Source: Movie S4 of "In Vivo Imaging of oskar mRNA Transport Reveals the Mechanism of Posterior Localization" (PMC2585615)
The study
Oskar mRNA accumulates at the posterior pole of the Drosophila oocyte during mid-oogenesis, and how it gets there was disputed. The authors film labelled oskar mRNA particles in living oocytes, in wild type and in mutants, and analyse how they behave.

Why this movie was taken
It is part of the basic description of particles in wild-type oocytes (label "wt (oskMS2/MS2-GFP)"), as a magnified area of oocyte cytoplasm. The oskar mRNA carries 10 MS2-binding sites, which are bound by MS2-GFP, so bright grey spots report tagged oskar mRNA. Imaging was fast wide-field deconvolution microscopy in a single focal plane. Two panels are shown: the left carries the label and scale bar; the right appears to be the same area with coloured dots and lines, tracks added by the authors to selected particles. The right panel may also merge successive frames, but this is not stated. The posterior of the oocyte is to the right. Scale bar 2 µm. The frame interval is not stated for this movie.

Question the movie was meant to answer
How do individual oskar mRNA particles behave in the oocyte cytoplasm, and how do their paths compare with one another?

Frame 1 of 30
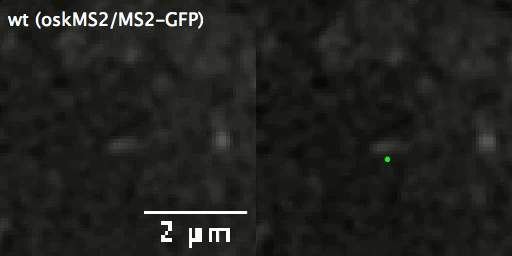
The Drosophila oocyte at mid-oogenesis is gathering oskar mRNA at its posterior pole, where the Oskar protein made from it will set up the germ plasm and specify the abdomen. The nurse cells transcribe oskar and pass it into the oocyte, where it travels as ribonucleoprotein particles containing RNA and proteins such as Staufen. Earlier genetics showed that localization needs microtubules and the plus-end motor kinesin-1, but left open whether motors carry the RNA or whether it drifts by diffusion or cytoplasmic flow and is trapped at the pole. Following single particles can separate these: motor transport gives fast, straight runs, whereas diffusion gives jitter and flow sweeps neighbours along together.

In this few-micrometre patch of cytoplasm, two particles carry enough MS2-GFP-bound oskar to stand out most clearly, and a slightly fainter one lies to the side. Of the two, one is compact; the other, about 2 µm farther from the posterior and the one the authors have marked, is stretched to roughly 0.6 µm along the anterior–posterior axis. It was probably moving along that axis during the exposure, though two adjacent particles could look the same, and one frame cannot give its direction. The dim haze around them may include unbound MS2-GFP, smaller particles and out-of-focus RNA.

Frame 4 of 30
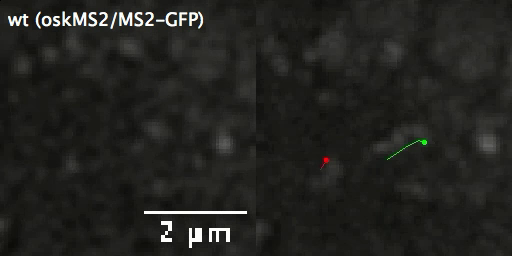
The oocyte is moving one oskar particle toward its posterior while a brighter neighbour stays almost where it was. The marked particle advances about 0.75 µm, mostly posteriorly along a gently curved path; its first step, about 0.35 µm, is the longest, and the next two are nearer 0.2 µm. It is compact in the second frame, which favours motion blur over two adjacent particles as the cause of its earlier stretch, and it smears again in the third, so the size of the later steps is less certain.

Bulk flow sweeping the whole patch along would have carried the bright particle about 0.75 µm too, yet that one shifts only about 0.1 µm. The persistent, directed path suggests a motor, probably kinesin-1 on a bent microtubule, but four frames cannot prove this.

A second, fainter particle farther anterior has become trackable and moves about 0.2 µm, more sideways than posteriorly, so paths already differ within a few micrometres. The right panel keeps the first particle's earlier positions, so its trail is accumulated signal, not new RNA.

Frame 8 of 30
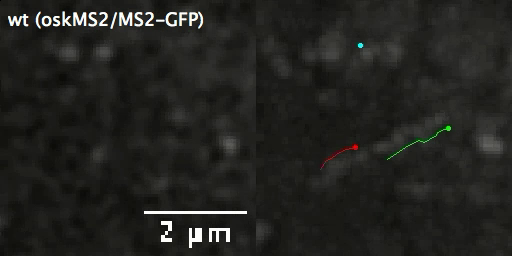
The oocyte is carrying two oskar particles toward its posterior at once, each with its own rhythm. The particle that first moved mostly sideways has turned onto a curved posterior run, covering about 0.6 µm as its steps grow from about 0.1 to 0.2 µm per frame. The first runner takes one more long step of about 0.25 µm, then slows to roughly 0.05–0.12 µm per frame without stopping. Fewer engaged motors, brief detachments or an obstacle could each slow it.

The two paths are nearly parallel, which local flow could also produce, but the bright particle nearer the pole still shifts only about 0.1 µm. At one side of the patch, a newly marked particle has moved about 0.2 µm toward the anterior over the last three steps, and about 0.5 µm in all if it is the particle seen there in frame 4; crowding makes that link uncertain. One uniform current cannot explain these paths. Microtubules of mixed orientation could, with kinesin-1 moving RNA both ways; dynein is another candidate for the anterior movement.

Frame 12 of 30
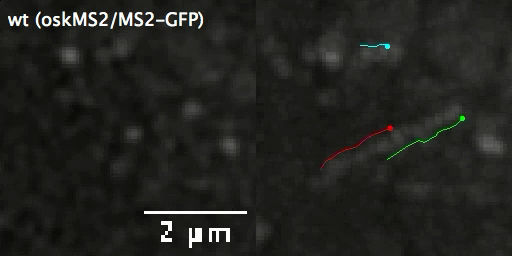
The oocyte now seems to be sending two oskar particles along one route, one behind the other and at different speeds. The trailing particle speeds up, from about 0.1 to nearly 0.3 µm per frame, while the leader creeps at 0.05–0.12 µm per frame, so their gap closes from roughly 1.75 to 1.25 µm. The drawn tracks sit slightly off the particles; the particles themselves show the follower reaching within about 0.1 µm of the leader's earlier path, closer than the "nearly parallel" I described.

Sharing a path but not a speed fits motors working independently on one microtubule or a bundle, though optical resolution cannot tell these apart. Steady flow explains it less well, and the bright particle nearer the pole still barely moves.

The third tracked particle moves posteriorly by 0.35–0.4 µm, almost all in the first two frames, then nearly stops. If it did move toward the anterior just before, it has now reversed, as confined wandering or short runs on microtubules of mixed orientation would allow.

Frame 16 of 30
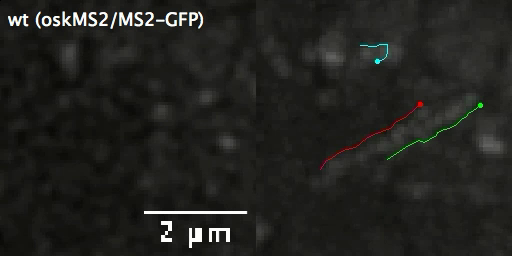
The oocyte keeps drawing the two oskar particles toward its posterior, and the follower keeps gaining. It travels about 0.7 µm in steps of roughly 0.15, 0.2, 0.3 and 0.05 µm, while the leader covers about 0.4 µm, so their gap shrinks from 1.25 to 0.9 µm. Both take their longest step of the interval between frames 14 and 15, which a brief shared push could explain, but the follower then almost halts while the leader goes on. The bright particle nearer the pole again shifts only about 0.1 µm. Different motors on each particle remain the likelier account.

The follower now lies roughly 0.2 µm to one side of the leader's trail, so my "one route" looks too strong: neighbouring, roughly parallel microtubules, perhaps bundled, fit better.

The third particle's posterior run ends. Its track turns sideways, then back toward the anterior, in steps near 0.1 µm, but the particle itself shifts less and is faint by the end. It may have detached and be diffusing or leaving focus; switching to another microtubule remains possible.

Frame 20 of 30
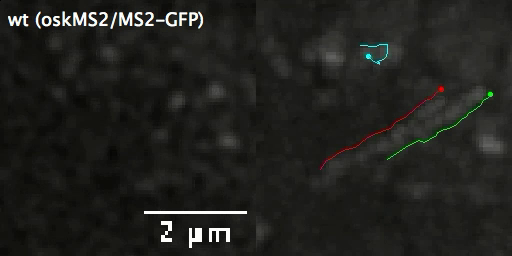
The oocyte keeps advancing both oskar particles toward its posterior, but the follower has lost most of its speed advantage. The spots themselves move only about 0.4 µm (follower) and 0.2 µm (leader), narrowing the gap from 0.9 to just under 0.8 µm. The follower's steps fall to about 0.1 µm per frame, from as much as 0.3, and it slowed at about the same distance along the route as the leader did after frame 5. A local obstacle, denser cytoplasm or a change in the microtubules there could slow both; fewer engaged motors on each is also possible. Shared local movement, such as a drifting microtubule bundle, is not excluded, but the two do not take their longer steps together and the bright particle nearer the pole stays put.

The third particle travels about 0.3 µm, mostly toward the anterior. It brightens again, so my suggestion that it was leaving focus is weakened. It now lies only about 0.1 µm from where its track began, after a path of roughly 1.2 µm. Such doubling back gains little ground and fits confined diffusion, or motor runs along microtubules of mixed orientation.

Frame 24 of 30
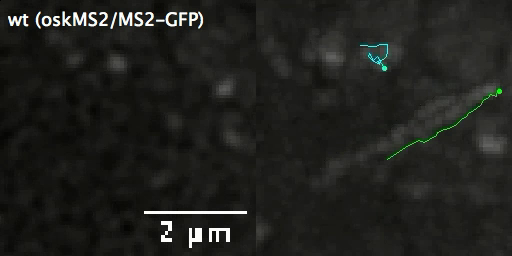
The oocyte stops showing one of its two posterior-bound oskar particles. The follower advances about 0.1 µm per frame for two more frames, closing the gap to roughly 0.6 µm, then disappears in a single frame and its track ends. It probably left the thin focal plane, perhaps along a tilted microtubule. Merging with the leader would need a 0.6 µm jump, about twice its largest earlier step; the leader does brighten in the next two frames, but was almost as bright at frame 19. Breakup or unbinding of MS2-GFP cannot be excluded.

While the follower advanced, the leader hardly moved; it later steps about 0.1 µm posteriorly. Its stall weakens my suggestion that a drifting bundle carried both, and favours independent motor activity. A faint unmarked particle lingers beside the leader's old path, then in the last step moves about 0.3 µm posteriorly along it, so the route may be taking another particle.

The third particle wanders in steps of roughly 0.1 µm, turning repeatedly before ending about 0.2 µm from its starting point for this interval. That fits confined diffusion better than a sustained motor run, although brief opposing runs remain possible. Directed and wandering oskar particles thus coexist within 2–3 µm of cytoplasm.

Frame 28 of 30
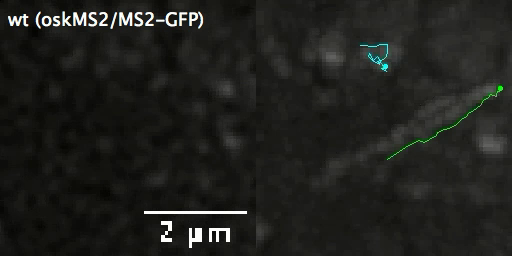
The oocyte has stopped moving its surviving tracked posterior-bound oskar particle. After advancing roughly 2.3 µm from its first position, the leader jitters by less than 0.1 µm with almost no net progress, much like the bright particle nearer the pole. A paused particle may be tethered, held by stalled or opposing motors, or detached in crowded cytoplasm. Nothing here shows that it has reached the posterior cortex, so this need not be anchoring.

The third particle stays within about 0.1 µm for two frames, fades, then can no longer be told from background. Its drawn track continues, but I would put little weight on those last steps. It has probably left focus; bleaching alone would rarely act so abruptly.

Behind the leader, the faint unmarked particle goes on posteriorly by about 0.5 µm, with one step of about 0.3 µm and then steps of 0.1 µm or less. It is dim but stands above the background, and it keeps within about 0.1 µm of the path the leader took. The route therefore probably still supports transport while the leader is paused, which favours a local stop over a blocked route. The vanished follower returning to focus could mimic part of this, though it would have to reappear nearly 0.3 µm to one side.

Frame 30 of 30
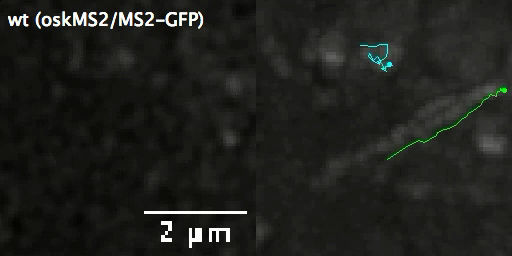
The oocyte is probably restarting its leading oskar particle. The particle advances toward the posterior in two steps of about 0.07 and 0.11 µm, nearly 0.2 µm in all, while the bright particle nearer the pole only jitters and has never shifted more than about 0.1 µm in two frames. This exceeds that jitter and continues the leader's earlier direction, so its halt looks like a reversible motor pause, but two steps do not prove it.

A particle brightens again where the third one had faded and shifts about 0.1 µm anteriorly and sideways. Its match to the drawn track suggests the third particle briefly left focus and returned, so I dismissed the last tracked steps too readily. The faint particle behind the leader makes no further progress and fades.

Over the movie, two marked particles made directed posterior runs at changing speeds, and an unmarked one probably made a shorter run, while nearby ones wandered or stayed put. In other recordings of wild-type oocytes, oskar particles move in all directions with a posterior bias, about 65% of tracks (PMC5643094), which this small patch cannot test.

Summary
The Drosophila oocyte gathers oskar mRNA at its posterior pole, where the Oskar protein made from it will assemble germ plasm. Earlier genetics showed that this needs microtubules and kinesin-1. Times are frame numbers because the interval is unknown.

In frames 1–4 a first particle, the leader, runs about 0.75 µm toward the posterior while a brighter neighbour barely shifts; after frame 5 it slows. By frame 8 a second particle, the follower, has turned onto a similar posterior course. It gains on the leader through frame 15, then slows, and it vanishes at frame 23, probably out of focus. The leader covers about 2.3 µm, stalls around frames 24–28, and is probably moving forward again by frame 30. A faint unmarked particle probably runs along the leader's old path in frames 23–28. A third marked particle moves briefly toward the posterior from frame 8, reverses by frame 16 and then wanders, fading and perhaps reappearing.

Directed, wandering and nearly stationary oskar particles thus coexist within a few micrometres. Motor-driven runs interrupted by pauses are the likeliest reading; neither motors nor microtubules are visible.

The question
The movie answers it partly. Individual particles can make long, directed runs at changing speed (frames 1–22) and can stall (24–28), while others wander (16–24) or hardly move throughout. The follower joins the leader's path to within 0.1 µm (frames 11–14), then runs parallel to it about 0.2 µm to one side, at a different speed; the third particle's path turns back on itself.

A stationary particle beside moving ones argues against one uniform current, and sustained directed runs argue against diffusion alone. Three selected tracks in one focal plane cannot measure a directional bias, identify the motor or show arrival at the pole. Without a frame interval they give no absolute speeds.

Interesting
1. Two marked particles, and probably a faint third traveller, use one narrow corridor one after the other (frames 8–28). This could be a bundle of similarly oriented microtubules. I am fairly confident of the shared corridor but not of the bundle. Imaging oskar with labelled microtubules, and EB1 for polarity, would test it.

2. The leader and follower do not step together, yet both slow at about the same place along the route (after frames 5 and 15), and the faint particle slows slightly farther on (after frame 25). A local obstacle or a change in the microtubules could act there; changing motor number or opposing dynein would more naturally vary from particle to particle. The speed changes are fairly certain, the common cause is a guess, and the frame 30 restart rests on two steps. Faster imaging of many particles through one corridor, and in kinesin-1 and dynein hypomorphs, would help separate these causes.

3. A bright particle nearer the pole moves only about 0.04 µm per frame and stays within about 0.15 µm of its average position. It may be tethered, caged by crowded cytoplasm or lacking active motors, and its brightness may mean more RNA copies. Such particles are not unusual: elsewhere only about 12% of oskar particles in wild-type oocytes were mobile (PMC5643094). Its low mobility is clear, the cause speculative. Calibrated intensity, displacement analysis over many particles and acute microtubule or actin depolymerization would test these ideas.

